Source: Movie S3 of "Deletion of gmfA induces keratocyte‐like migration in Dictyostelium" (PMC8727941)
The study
The authors knock out gmfA, the only Dictyostelium gene for glia maturation factor (GMF), a small protein related to cofilin and known from other work to inactivate the Arp2/3 complex, which nucleates and branches actin filaments. They examine growth, division, migration, adhesion and development in the mutant cells.

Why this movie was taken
It shows a living gmfA-null Dictyostelium discoideum cell (AX2 background) in which GmfA has been put back as a fusion with the fluorescent protein Venus. Green is Venus-gmfA, so brightness reports where the fusion protein is; there is no separate marker for actin, membrane or nucleus. Single panel, fluorescence only. According to the methods, live cells were on a glass-bottom chamber, mildly pressed under an agarose block, and imaged by confocal microscope with a 60x objective. 32 frames; frame interval and scale are not stated, and no clock or scale bar is visible in the frames seen.

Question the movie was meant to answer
How is Venus-gmfA distributed inside a cell as it migrates, and does that distribution change over time?

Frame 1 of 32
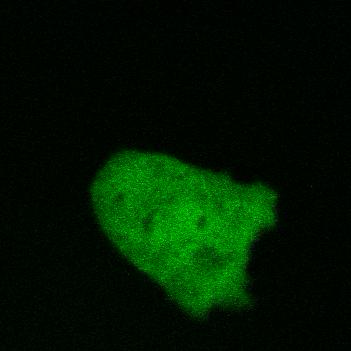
This Dictyostelium cell crawls by polymerising actin at its front: in work on this and other amoeboid cells, the Arp2/3 complex nucleates new filaments as branches on existing ones and the growing network pushes out a pseudopod, while myosin II helps retract the rear. GMF, a cofilin relative, binds Arp2/3, inhibits nucleation and promotes debranching in other systems, so it should help dismantle and renew that network. Here Venus-gmfA is the cell's only GmfA, and the question is whether it gathers where branched actin is being built or stays in the cytosol.

At this moment most Venus-gmfA appears dispersed through the cytoplasm, as expected of a small, soluble protein of which only a fraction is bound at any time. The signal fills the cell body and reaches into the projections, with no clear rim at the cortex. The small dark spots are compartments that exclude the fusion, probably vesicles or vacuoles; the larger, dimmer patch could be a vacuole or the nucleus, which cannot be settled without a marker. The slightly brighter centre may only reflect thicker cytoplasm.

The cell is already asymmetric, with one broad, smooth end and an opposite side drawn into blunt projections. These could be pseudopods or a retracting, still-attached rear; a single frame cannot tell which end leads.

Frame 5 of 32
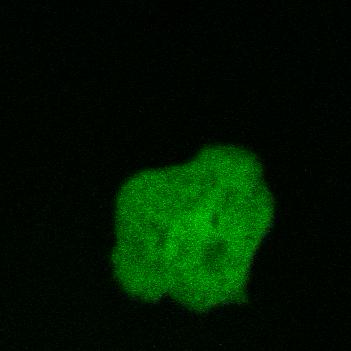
The cell is withdrawing its broad, smooth end while building new protrusions on its flanks. That end pulls in steadily from the first frame, so it is a retracting rear here rather than a front; which way the cell was moving before is unknown. One lobe starts as a small bump between that end and the old side projection, then widens and absorbs the projection; a second bulges from the opposite flank a little later. The tips at the base barely move, probably because they are still attached. Two competing lobes leave the new front undecided, and the cell as a whole has shifted only slightly.

Their stepwise growth suggests pseudopods driven by Arp2/3 networks, although pressure-driven blebs, favoured under a stiff agarose overlay in other work (PMC7007555), cannot be excluded without an actin marker or frame interval. Venus-gmfA fills both lobes at about the cytoplasmic level or slightly lower, with no bright leading rim. Most of it probably flows in with the cytosol; a small Arp2/3-bound pool could be hidden.

The larger dim patch has become rounder and clearer, perhaps by moving into focus, but its identity remains open.

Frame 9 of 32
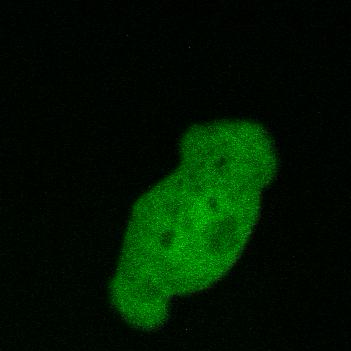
The cell is stretching between two opposing fronts, so its polarity is still unresolved. The upper lobe advances and widens steadily while the lower one pushes out the other way. Between them, the left flank draws in and the pointed tips at the base are pulled in early, leaving a smooth edge. The presumed attachments there have probably let go, with cortical myosin II tension possibly helping to retract these sides. Steady growth of both lobes fits actin-driven pseudopods better than abrupt blebs, but without a frame interval this is not decisive.

Venus-gmfA fills both lobes at nearly the cell-body level, slightly lower in the upper one, with no persistent rim at either advancing edge. Two active fronts without visible enrichment strengthen the case for a mostly cytosolic pool, though a small, rapidly exchanging Arp2/3-bound fraction could go unseen.

The large dim patch becomes a broader oval with darker parts inside, making the nucleus, with nucleoli, more plausible, but still unproven. Its partial dimness could reflect some fusion protein inside it or cytoplasm above and below.

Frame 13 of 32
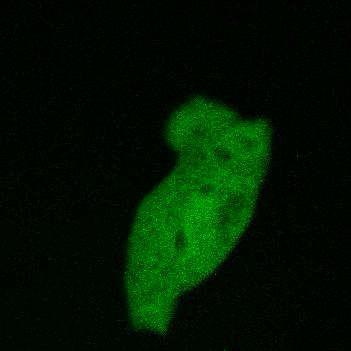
The cell is beginning to resolve its two-way stretch in favour of the upper front. The lower lobe soon stops advancing; its end flattens and then stays nearly fixed between two corners while its outer side draws in, turning it into a narrow stalk. It now looks more like a still-attached rear than a rival front, probably narrowed by cortical myosin II tension.

The upper front splits: a notch appears early, the rounded lobe beside it keeps advancing outward and to one side, and the other part remains as a blunt corner that gains little ground. Splitting an existing front is a common way for Dictyostelium to steer, probably by concentrating Arp2/3-driven growth in one part.

Venus-gmfA shows no lasting rim or patch on either branch; the advancing lobe is even slightly dimmer than the cell body, so any bound pool there must be small or short-lived. The presumed nucleus shifts modestly toward the upper front and lengthens along the flank, as a deformable organelle carried forward would.

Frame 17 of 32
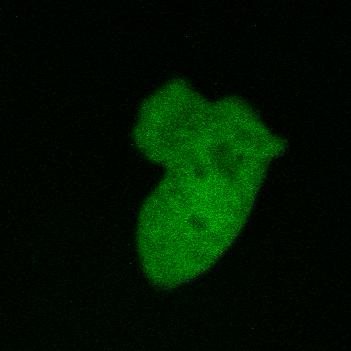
The cell has now committed to the upper front and is bringing its rear in. The former lower lobe first narrows, then tapers and rounds up into a smooth end, losing its corners. Its last attachments have presumably released, with cortical myosin II tension probably rounding the cortex and pushing cytoplasm forward. The presumed nucleus travels from the flank to the base of the front, and small vesicles move the same way.

Steering is not settled: the earlier notch fills in, the left lobe keeps widening, and a new rounded lobe then bulges from the other half, while its outer corner sharpens into a short projection. So the branch that had seemed to be losing has restarted growth, probably with renewed Arp2/3 activity.

Venus-gmfA enters all these protrusions without a sharp rim. The left lobe's outer part becomes slightly brighter than the zone behind it, but not brighter than the cell body. Weak recruitment is possible, but so are thickness differences or organelles excluding the fusion behind it. The retracting rear is in fact brighter than the advancing front: at equal depth from the edge the front is about 10–15% dimmer. That is the opposite of front enrichment, and most simply means that the front is thinner or more crowded with organelles than the rounded, contracting rear.

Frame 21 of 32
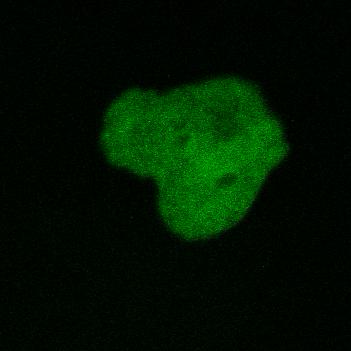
The cell is moving its mass out of the shrinking rear and into a front that broadens instead of narrowing to one direction. The rear shortens at a nearly even pace and stays rounded, which fits sustained cortical contraction, probably by myosin II, after its attachments released. A vesicle there is carried forward as it shortens.

The left lobe turns sideways: its former tip stops while its outer edge keeps advancing. The other half pushes steadily upward, and small bumps along the shared margin merge until the notch between the lobes is largely gone, suggesting several neighbouring sites of actin growth. The side projection holds its place and is absorbed into the widening flank, perhaps because it remains attached. The presumed nucleus follows the upper half, but this need not mean that half has won.

Venus-gmfA still forms no sharp rim on either advancing edge. The faint outer brightening of the left lobe persists without exceeding the cell body, so weak recruitment remains possible, but a mostly cytosolic pool fits better.

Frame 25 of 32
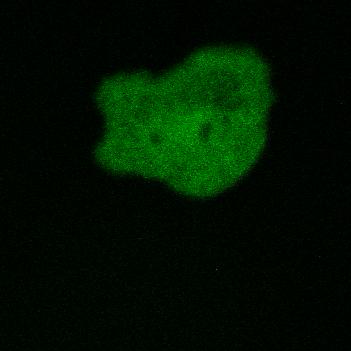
The cell is now favouring the upper half of its front. That half pushes forward at a nearly even pace, with the presumed nucleus just behind it, while the rear shortens just as steadily into a broad, rounded margin, as sustained cortical contraction would produce. One vesicle is carried forward from the rear; another drifts into the base of the left lobe, which suggests that cytoplasm still supplies both, unless motors are carrying these vesicles.

The left lobe gains little more ground outward. Its edge hollows between two blunt corners: the lower stays put, probably attached, while the upper still creeps forward, so actin growth there has probably become local rather than stopped. The notch I called largely gone reopens as the upper half advances, then becomes shallower. The old side projection smooths away, and a small new one beside the upper front hardly lasts.

Venus-gmfA shows no sharp rim on the advancing or stalled edge. The left lobe's outer brightening weakens as that edge stalls, which permits weak, transient recruitment but equally changing thickness.

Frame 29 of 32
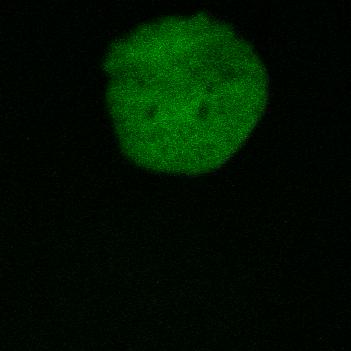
The cell is settling its competing lobes by merging them into one broad front, while the rear and the left lobe's lower corner draw in. The margin between the lobes fills first, then pushes outward until the notch is gone. So the upper half did not simply win; probably neighbouring actin-growth sites joined into one advancing edge. The rear still retracts, but at only about half its previous pace, while the front keeps its speed and the cell becomes nearly round. With little tail left to bring in, the strongest phase of rear retraction is probably over. The lower corner barely moves at first, then withdraws as the left edge straightens, as if its attachment released and cortical tension, probably from myosin II, rounded the side. The two clearest vesicles move forward, roughly keeping pace with the rear, while the presumed nucleus stays behind the other side of the front with a blurred outline, perhaps slightly out of focus.

Venus-gmfA develops a broad, diffuse brighter zone behind the newly filled margin. It appears as the notch fills and persists as the margin advances, about 10% above the usual cytoplasmic level and now nearly matching the cell centre, while the front beside the presumed nucleus stays dim. For the first time an advancing region is as bright as, or brighter than, the retracting rear. This is the best hint yet of front enrichment, but it forms no sharp rim; thicker cytoplasm could equally explain it, so a mostly cytosolic pool still fits.

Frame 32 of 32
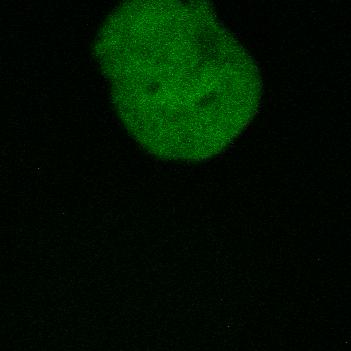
The cell ends the movie by concentrating its advance in the left part of the merged front. That part rounds outward and forward until its edge leaves the field, while the other shoulder draws in to a straight slope. A shallow gap separates the small projection there from the main lobe, so the merged front I described did not stay one even edge; actin growth has probably shifted to one side again. The rear keeps shortening, now at less than half the pace it had while the long tail was being pulled in. The left vesicle moves forward about twice as far as the rear or the other vesicle, suggesting that cytoplasm flows preferentially into the leading lobe, though motor transport could do the same. The presumed nucleus also moves forward and toward the leading side, coming to lie behind the small projection, where it looks darker and sharper, either because it is better in focus or because the cell is thinner there.

Venus-gmfA's brighter zone fades across the middle of the front and stays only slightly above the cell-body level behind the leading left part, weakening that hint of enrichment, though the foremost edge is now out of view. Across the movie the whole cell dims steadily by about a quarter without changing its area, most simply bleaching, and the fusion stays mostly cytosolic whichever region leads. A small, briefly Arp2/3-bound pool remains possible; localisation alone cannot test GmfA's activity.

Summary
A Dictyostelium cell crawls by extending actin-driven protrusions, in other work built largely by Arp2/3 branching, while myosin II contracts the rear. GMF proteins elsewhere inhibit Arp2/3 nucleation and promote debranching (PMC6057921), so GmfA could help renew these networks. The frame interval is unknown, so times are frame numbers. The cell began with a broad, smooth end and blunt projections (frame 1), then withdrew that end and extended two opposing lobes (frames 5–9), so it stretched while its centre moved less than a tenth of a cell diameter. By frame 13 the lower lobe had stalled and narrowed. By frame 17 it was a rounded, retracting rear, so the upper front had won. That front split, broadened and partly merged (frames 11–29), then advanced mainly on its left side until its leading edge passed out of the field (frames 31–32). The rear retracted at a nearly even pace from about frame 15 to 25, probably by cortical contraction, then at about half that pace or less, as vesicles and the presumed nucleus moved forward. From frame 17 to the end the cell travelled about two-thirds of its diameter. Venus-gmfA filled body, protrusions and rear throughout. Actin, Arp2/3 and myosin activity are inferred, not seen.

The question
Venus-gmfA is distributed through the cytoplasm during migration and changes little beyond following the cell's shape. The whole cell dims by about a quarter at constant area, most simply through bleaching. The fusion fills both opposing lobes (frame 9), the split front and retracting rear (frame 17), and the later front (frame 25), without a sharp rim at any edge in view. Around frames 14–24 the advancing regions are mostly some 10–15% dimmer than the retracting ones at equal depth from the edge, the opposite of front enrichment. Small vesicles and the presumed nucleus are dimmer. Faint outer brightening in one lobe (frames 17–21) and a diffuse zone behind the merged front, from frame 26 and weakening by frame 32, could reflect cytoplasmic thickness. The movie answers clearly for the bulk protein in this one cell, but only partly overall: without a volume or actin marker, a small, briefly Arp2/3-bound pool could be missed.

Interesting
First, a protrusion became the rear: the lower lobe advanced by frame 9, then retracted by frame 17. Polarity may be decided by competition between protrusions; in other work Dictyostelium extends two pseudopods at once about 20% of the time and retracts one (PMC2729408). I am confident of the conversion, but not its cause. Imaging actin and myosin II markers in wild-type, gmfA-null and rescued cells would test whether actin loss or myosin arrival comes first, and whether GmfA matters.

Second, a large oval, probably the nucleus, stays dimmer than the cytoplasm throughout and moves forward with the front. Venus-gmfA may be partly kept out, by size or export. The oval looks about 20% dimmer at first and 30% or more once in the front, where a thinner cell could add to the effect. I am confident of the dimness, less of the identity. A nuclear marker, Venus alone and z-stacks would test this.

Third, the diffuse frontal brightening of frames 26–29 might reflect weak binding to new actin networks, because it appeared where the margin was filling and reversed the earlier order in which the front was dimmer than the rear. My confidence is low. Ratio imaging against a soluble red protein, with an Arp2/3 marker and an Arp2/3-binding mutant of GmfA, would separate binding from thickness.

